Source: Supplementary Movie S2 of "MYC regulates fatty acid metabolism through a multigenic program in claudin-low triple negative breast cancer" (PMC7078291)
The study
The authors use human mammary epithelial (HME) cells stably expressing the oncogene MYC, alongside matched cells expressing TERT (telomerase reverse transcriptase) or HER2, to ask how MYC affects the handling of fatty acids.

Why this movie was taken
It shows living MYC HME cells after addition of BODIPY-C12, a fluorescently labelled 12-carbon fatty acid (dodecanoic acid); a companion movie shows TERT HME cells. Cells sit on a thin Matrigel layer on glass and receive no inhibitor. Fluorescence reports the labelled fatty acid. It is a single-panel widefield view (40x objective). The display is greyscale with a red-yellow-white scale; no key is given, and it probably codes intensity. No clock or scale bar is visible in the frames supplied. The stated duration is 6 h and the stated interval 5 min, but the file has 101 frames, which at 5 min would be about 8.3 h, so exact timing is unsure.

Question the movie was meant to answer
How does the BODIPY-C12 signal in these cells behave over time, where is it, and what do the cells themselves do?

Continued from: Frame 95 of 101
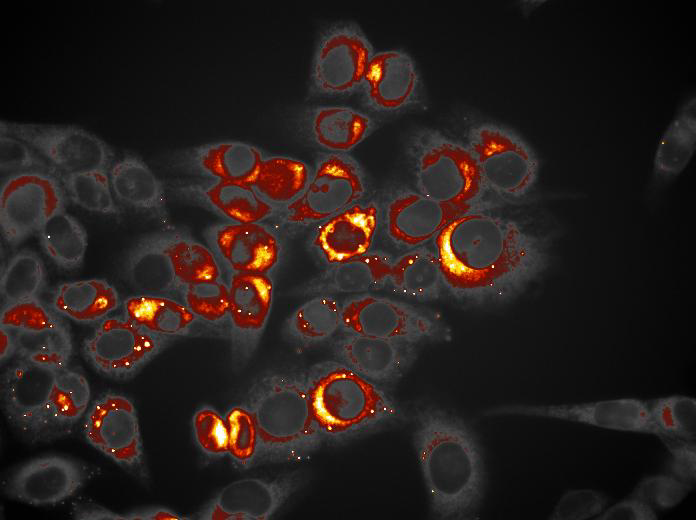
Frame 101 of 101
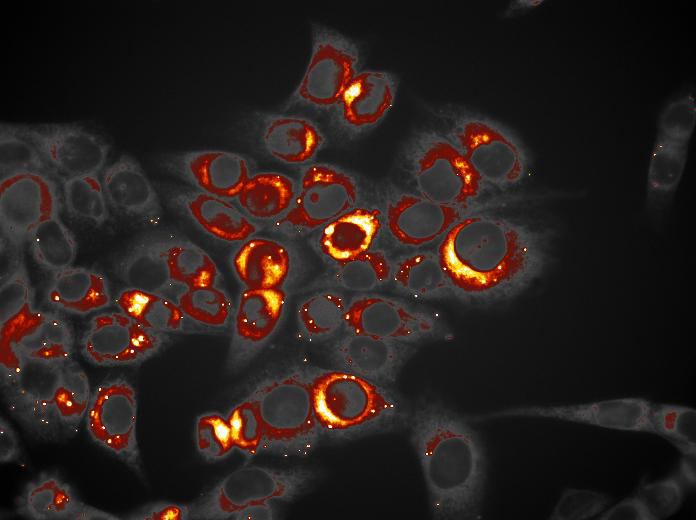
By the end, the MYC cells hold BODIPY-C12 mostly in perinuclear membranes, with a smaller share in puncta, and shape changes still drive the quickest brightness shifts. In the newest daughters, the saturated masses shrink toward the shared contact as dark areas, probably nuclei, widen behind them. That repeats the order seen in the left-cluster and brightest pairs.

The brightest pair's upper member rounds again and its bands intensify, while its sister keeps label at the contact. A flat cell at the lower left, barely labelled before, contracts within the last two frames and shows a bright juxtanuclear patch. So sudden a gain points to thickness and gathered membranes, not new uptake. The once-shrunken left cell spreads out, its intense foci gone, so it was alive and its compaction reversible.

The bright central cell's margin becomes somewhat smoother, so probable blebbing or retraction was at least partly transient; its nuclear region stays darker than the cytoplasm and undivided. The rounded cell in the group above becomes ring-like but does not divide before the movie ends. Flat cells keep their crescents, and puncta are widespread and mostly tiny, leaving their identity unresolved.

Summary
MYC-driven mammary cells take in BODIPY-C12 and hold most of it in perinuclear membranes, probably ER and Golgi, with mitochondria possible. The first two frames are blank and label appears in frame 3; times count from there at 5 min per frame, and shrink by just over a quarter if the movie lasts 6 h. Signal climbs fastest over the first six or seven labelled frames (about 30 min), then slowly. By frame 32 (about 2.4 h), perinuclear crescents and small puncta have built up. At least seven divisions occur: by frame 15 (1 h), at 44–47 (about 3.5 h, two cells), at 56–57 (4.5 h, two almost together), by 75 (6 h) and by 83 (6.7 h). Rounding concentrates labelled membranes and makes cells look brighter; daughters inherit label, then flatten as nuclei reappear. Undivided flat cells gain more slowly but keep gaining. Cells migrate throughout and regroup.

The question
BODIPY-C12 signal rises overall (frames 3, 32, 67, 101), unevenly. It is mainly cytoplasmic and perinuclear, often one-sided, with puncta multiplying; nuclei stay darker. Thickness inflates rounded cells: as the angular cell rounds (frames 40–53), signal per area rises roughly 2.5-fold but its summed signal only about 1.6-fold. Yet the large flat cell's crescent brightens through frames 57–90 without rounding, which supports continued accumulation.

In the companion TERT movie, shown with the same palette, cell signal starts similar but nearly levels off by frame 19, whereas MYC cells keep rising and end about 30% higher. TERT cells also move three to five times less over 30 frames; MYC cells typically shift about half a nuclear diameter, the fastest about three. The one TERT division seen stays dim, but so does the equally early MYC division, so its timing matters. This fits a MYC effect, but it is one field each and equal exposure is not stated. Organelle identity, metabolic fate and the balance of import and loss remain unresolved.

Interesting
After several later divisions, sisters concentrate label toward their shared contact (frames 67, 83, 101). This is not universal: the joined pair present from the start labels first at its outer ends (frames 8–11), one upper-cluster daughter has an outer patch (46–47), and the topmost cells, not seen to divide, also face patches toward each other (frames 86–101). In other mammalian cells, Golgi re-forms as two ribbons on opposite sides of each daughter nucleus, the larger by the centrosome and the smaller near the midbody, before they fuse [PMC4679863]. That could give either pattern. My confidence is moderate; Golgi, ER and centrosome markers with confocal imaging would test it.

Undivided neighbours differ persistently: in frames 67–101, a cell below the chain keeps a bright ring while the flat cell touching it stays much dimmer, though it too gains. This may mean different uptake, esterification or MYC level; thickness contributes. My confidence is moderate. Volume-corrected imaging with a MYC reporter and fatty acid transporter staining could separate these.

Puncta multiply from a handful near frame 17 to a couple of hundred detections by frame 101 (some are texture in bright crescents), while most stay tiny. They multiply in TERT cells too, so they are not specific to MYC. Fatty acid may enter many small lipid droplets, turn over quickly or collect in lysosomes. In placental tissue, BODIPY-C12 puncta overlapped a neutral-lipid stain in some cell types but little in others [PMC4849650], so identity needs testing. Perilipin and LAMP1 markers, DGAT inhibition and lipid chromatography would discriminate.

